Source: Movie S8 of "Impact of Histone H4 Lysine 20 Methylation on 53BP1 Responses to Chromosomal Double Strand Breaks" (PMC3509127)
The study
The authors use a focused multi-photon laser (780 nm) to make DNA damage, including double-strand breaks, in a tiny volume of the nucleus of living mouse embryonic fibroblasts, film a fluorescent DNA repair protein, and test how enzymes that methylate histones affect its behaviour.

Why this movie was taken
It is the typical example for wild type fibroblasts treated with siRNA against the histone methyltransferase WHSC1, filmed about 48 h after transfection; a companion movie shows control siRNA. The cells stably express mCherry-F53BP1 at low level, a fragment of 53BP1 containing its chromatin-localization domains (shown in grey). Widefield epifluorescence, single panel, one nucleus. The laser is applied for 5 s after two pre-damage images; frames were taken every 10 or 30 s. The printed clock (min:sec) runs from -00:40 to 20:30, with negative times presumably before the laser. The white box is not explained in the paper; it probably marks the targeted region. Scale bar 10 µm.

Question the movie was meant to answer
With WHSC1 depleted, does the distribution of mCherry-F53BP1 in the nucleus change after laser damage and, if so, where and on what time course?

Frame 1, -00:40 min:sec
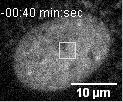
This fibroblast nucleus is still undamaged, and its mCherry-F53BP1 is spread through the nucleoplasm, ready to be recruited. The reporter carries the chromatin-localization part of 53BP1, a protein that gathers around double-strand breaks and favours end joining over resection. From other work, ATM phosphorylates H2AX beside a break, MDC1 binds that mark, and RNF8 and RNF168 ubiquitinate the surrounding chromatin. 53BP1 dimers then dock on nucleosomes carrying both ubiquitinated H2A and H4K20me2, the latter gripped by the tandem Tudor domain, and assemble into oligomers there (PMC7666136). H4K20me2 is already present throughout undamaged chromatin, but WHSC1 has been proposed to add more at breaks. Depleting it asks whether 53BP1 needs that local methylation or can use what is already there.

The reporter fills the oval nucleus, roughly 20 µm long, and is weak outside it, so the fragment is nuclear and mostly not concentrated. Several slightly brighter grains, including one near the nuclear edge, keep their places through the pre-damage frames, so they are probably small real accumulations, perhaps at spontaneous damage, rather than noise. The dimmer patches are probably nucleoli, which hold less of the reporter; one reaches into a corner of the boxed, presumably targeted, region. Nothing has accumulated there, giving the baseline. The frame cannot show how completely WHSC1 was depleted.

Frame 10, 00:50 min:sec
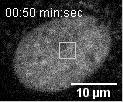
The nucleus has now presumably been hit by the laser, but mCherry-F53BP1 has not yet gathered at the damage. At clock 00:00 the reporter drops by about a quarter in a patch inside the boxed region, while the surrounding nucleoplasm hardly changes, so the box probably does mark the target. The laser pulse probably bleached mCherry there. The patch is no fuller at 00:10, then refills gradually as unbleached molecules exchange in, but by 00:50 only about half of the loss has been made good. Free protein would be expected to cross so small a region within seconds, so a refill lasting tens of seconds suggests that much of the reporter is slowed by weak, repeated binding to chromatin. Some loss of reporter from the damaged chromatin itself could add to the dip.

The level is still below baseline, so there is no sign of recruitment yet. A delay is expected even with WHSC1 present: H2AX phosphorylation and MDC1 binding come first, and RNF8 and RNF168 must then ubiquitinate H2A. In HeLa cells hit by ions, 53BP1 lagged by about 77 s after dense damage and about two minutes after sparser damage (PMC3408406). It is too early to judge the WHSC1 depletion.

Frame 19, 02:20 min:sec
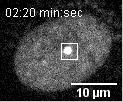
The damaged chromatin has begun to capture mCherry-F53BP1. A few grains just above background appear in the boxed region at 01:00, before the earlier loss there had been fully made good. They become a clear, lobed cluster by 01:20 and a compact focus by 01:40, then grow to a round patch about 1.7 µm across by 02:20. The lag of about a minute is close to the 77 s reported for 53BP1 after dense damage in HeLa cells (PMC3408406). A lag followed by a rapid rise suggests that binding sites had to be made first, probably by RNF8 and RNF168 ubiquitinating H2A, and that mobile reporter then filled them. The widening could reflect marks spreading along chromatin from several breaks, or simply a brighter focus; its centre looks saturated, so it cannot show whether binding is levelling off.

The rest of the nucleoplasm is slightly dimmer, by about 4% since 00:50, through capture, imaging bleaching or both. If WHSC1 was well depleted here, recruitment can start without its full activity, probably using H4K20me2 already present. Whether the rate is normal needs the control.

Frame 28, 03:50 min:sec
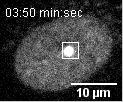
The damaged chromatin keeps gaining mCherry-F53BP1, and its patch widens from about 1.7 to 2.3 µm, so the reporter-filled area nearly doubles in 90 s. This is somewhat slower than the first burst but far from levelling off. The growth is also one-sided: relative to the nucleus, the reporter advances about 0.3 to 0.5 µm over much of the rim, but only about 0.1 µm on the side facing the dim patch that is probably a nucleolus. A brightening, saturated centre would blur outward evenly, so at least part of the spread is probably real binding to newly ubiquitinated nucleosomes, in chromatin that is available on one side and scarce on the other.

The reporter stays confined to this one site, without spreading across the nucleus, as expected if its binding marks are made only near the breaks. The nucleoplasm is only about 5% dimmer, so most of its reporter pool seems to remain free or weakly bound. The faint grain near the nuclear edge holds its place and is probably a small pre-existing focus. If WHSC1 is well depleted, the captured reporter is retained and added to without its full activity.

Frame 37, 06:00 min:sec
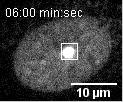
The damaged chromatin is still accumulating mCherry-F53BP1, but its patch widens more slowly than before: from about 2.3 to 2.6 µm over these two minutes, most of it by about 04:50. The rim also looks less sharp, with a faint halo, which blur from a brightening, saturated centre could explain. Blur would not explain the lopsidedness. Relative to the nucleus, the reporter's edge still does not move toward the dim, probably nucleolar, patch, while it advances on the far side. Reporter is probably binding nucleosomes newly ubiquitinated farther from the breaks, where there is chromatin to mark. The slowing fits an approach to balance between binding and release, or slower marking at the rim, but does not tell them apart.

The surrounding nucleoplasm has dimmed by about a further 6% yet remains well filled. Capture and imaging bleaching could both contribute, so this does not measure recruitment. The faint grain near the nuclear edge keeps its place but is weakening, while other small grains persist, as pre-existing foci would. If WHSC1 is well depleted, the damaged site has held its reporter for several minutes without full WHSC1 activity.

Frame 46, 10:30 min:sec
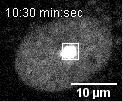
The damaged chromatin keeps accumulating mCherry-F53BP1, and its domain grows from about 2.6 to 3.2 µm across. The width increases slightly more slowly per minute than over the previous two minutes, so recruitment is decelerating but has not stopped. The growth is uneven: by 10:00 to 10:30 a ragged lobe pushes out about 0.4 to 0.6 µm farther on one flank, while the opposite flank hardly moves and the side facing the dim, probably nucleolar, patch advances only a little. A brightening, saturated centre would blur outward more evenly. Some of this is therefore probably reporter binding chromatin farther from the breaks, as RNF168-dependent ubiquitination spreads along γH2AX domains, or local chromatin loosening.

The nucleoplasm dims a little more, through capture, bleaching or both. The grain near the nuclear edge is fading faster than the nucleoplasm around it, whereas at least two other grains keep their places and much of their contrast. It may be losing its reporter or leaving the focal plane. If WHSC1 is well depleted, ten minutes of accumulation and spreading do not require its full activity.

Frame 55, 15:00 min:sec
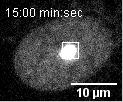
The damaged chromatin is still holding mCherry-F53BP1, and its domain enlarges only slightly, from about 3.2 to 3.5 µm, roughly half as fast as over the preceding minutes. Net binding near the rim may be slowing as release catches up or as fewer new nucleosomes are ubiquitinated, but the saturated centre could still be filling unseen. The ragged lobe persists on the same side throughout, so it is probably a real feature of the reporter-bound chromatin, perhaps following local chromatin arrangement. By 15:00 it reaches little farther from the domain's original centre than at 10:30, and most of the small gain seems to come from other parts of the rim.

The nucleoplasm dims slightly again but remains filled, so reporter supply has not visibly run out, though capture and bleaching cannot be separated. No dispersal of the focus is visible at 15 minutes. If WHSC1 is well depleted, sustained retention does not require its full activity; a modest kinetic effect would need the control.

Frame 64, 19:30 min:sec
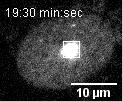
The laser-damaged chromatin still retains mCherry-F53BP1, and its domain barely grows, from about 3.5 to 3.7 µm, little more than the variation between frames. Visible spreading has nearly levelled off, although reporter could still be accumulating in the saturated centre. The ragged lobe remains, and the nucleoplasm is slightly dimmer.

A second, much smaller accumulation now appears about 5.5 µm away, toward the nuclear edge. Nothing stands out there through 18:00; it is detectable at 18:30 and brightens through 19:00 to 19:30, so it is probably more than noise. No reporter visibly travels there from the large domain. It may mark a spontaneous break or replication-associated lesion newly recruiting reporter, but an existing focus moving into the focal plane would look similar. It is not the earlier grain near the nuclear edge, which lay about 9 µm from this place.

If WHSC1 is well depleted, retention for nearly 20 minutes does not need its full activity; one small focus says nothing specific about WHSC1.

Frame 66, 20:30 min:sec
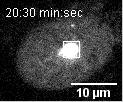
The reporter-bound chromatin now changes shape more than size. The domain as a whole gains only about 0.1 µm in width, but the ragged lobe lengthens into a pointed projection by 20:00 and fills in by 20:30. Measured against the nucleus, it reaches about 0.2 to 0.4 µm farther out in a minute, while the opposite edge moves less. That is fast beside the preceding slow growth. Much of the gain may be a strand of already-bound chromatin flexing outward or into focus. Fresh reporter binding along newly ubiquitinated chromatin could also contribute.

The small distant focus persists in every frame, becoming brighter and more compact, which makes noise unlikely. It stays in place to within about 0.2 µm, so it is probably tethered to chromatin; its origin remains unclear.

The movie ends with the reporter strongly concentrated at the damage and the nucleoplasm still filled. If WHSC1 is well depleted, recruitment from about one minute and retention past 20 minutes do not require its full activity, but only comparison with control cells can show whether rate or amount is reduced.

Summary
A fibroblast nucleus marks chromatin around DNA breaks so that 53BP1 can bind there and favour end joining. From other work, γH2AX and MDC1 bring in RNF8 and RNF168, which ubiquitinate H2A; 53BP1 reads this mark together with H4K20me2. Here mCherry-F53BP1 reports that binding.

Before damage (-00:40) the reporter filled the nucleoplasm, mostly unconcentrated apart from a few small, stable grains. At 00:00 it fell by about a quarter in the boxed region, probably through bleaching, and exchange with the nucleoplasm had replaced only about half of the loss by 00:50. Faint grains appeared there at 01:00, a focus by 01:40 and a 1.7 µm patch by 02:20. This lag and rapid rise suggest that binding sites were made first and a mobile, weakly binding pool then filled them. The reporter-bound domain widened ever more slowly, to about 2.6 µm by 06:00, 3.2 µm by 10:30, 3.5 µm by 15:00 and 3.8 µm by 20:30. It spread mostly away from a neighbouring dim, probably nucleolar, patch, and carried a ragged lobe on one flank. The nucleoplasm dimmed gradually, by about 30% overall, through capture, bleaching or both. A tiny second focus appeared from about 18:30.

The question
Yes. In this nucleus, treated with WHSC1 siRNA, mCherry-F53BP1 changes from a diffuse distribution to strong accumulation in and just beyond the boxed, presumably targeted, region. Comparing -00:40 with 02:20 shows this clearly. Accumulation starts at about 01:00, rises quickly to 02:20, and then the domain enlarges more slowly and unevenly (06:00, 15:00), with no dispersal by 20:30. The place and onset are clear, but the time course is only partly answered: the saturated centre hides the amount bound and any plateau, and blur adds to apparent width.

The companion siLuc control (Movie S9) behaves similarly. Its nucleus, of similar displayed brightness, shows the same dip at 00:00, accumulation that becomes visible by 01:30 in frames 30 s apart, and a domain of about 2.6 µm at 05:00 and 2.9 µm at 08:00, against 2.5 and 2.9 µm here. By 20:00 the control domain is about 3.1 µm and this one 3.7 µm. So this pair gives no sign that WHSC1 depletion delays or reduces recruitment. It is one nucleus each, with saturated centres and knockdown not visible, so it cannot exclude a modest effect, nor does it show that depletion enlarges the domain.

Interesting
The reporter-bound domain is lopsided. From the first minutes it spreads least toward the dim patch, and a lobe on one flank persists from about 10:00 and changes shape around 20:00. Marks may spread only where chromatin is available, with the nucleolus as a barrier, or a bound strand may move. I am confident of the shape but unsure of the cause. Unsaturated 3D imaging with labelled histone H2B, a nucleolar marker and γH2AX staining could separate these.

A small focus appears about 5.5 µm away near 18:30 and roughly doubles in brightness by 20:30, at a place where no earlier grain lay. It could be a spontaneous or replication-associated lesion, or an older focus entering the focal plane. I am fairly sure it is real, but not that it is new. Z-stacks, unirradiated nuclei imaged equally, and a PCNA marker would test this.

Recruitment follows a lag of about a minute and then rises steeply. In HeLa cells hit by ions, 53BP1 lagged by 77 s after dense damage, whereas MDC1 lagged by only 17 s in another cell line (PMC3408406). A step after MDC1, probably ubiquitination, may therefore set this delay, although early binding may be hidden by the incomplete refilling after the laser. I am fairly sure of the lag and unsure of the step. RNF8 or RNF168 depletion, and co-imaging MDC1 with the reporter at unsaturated exposure, would test it.

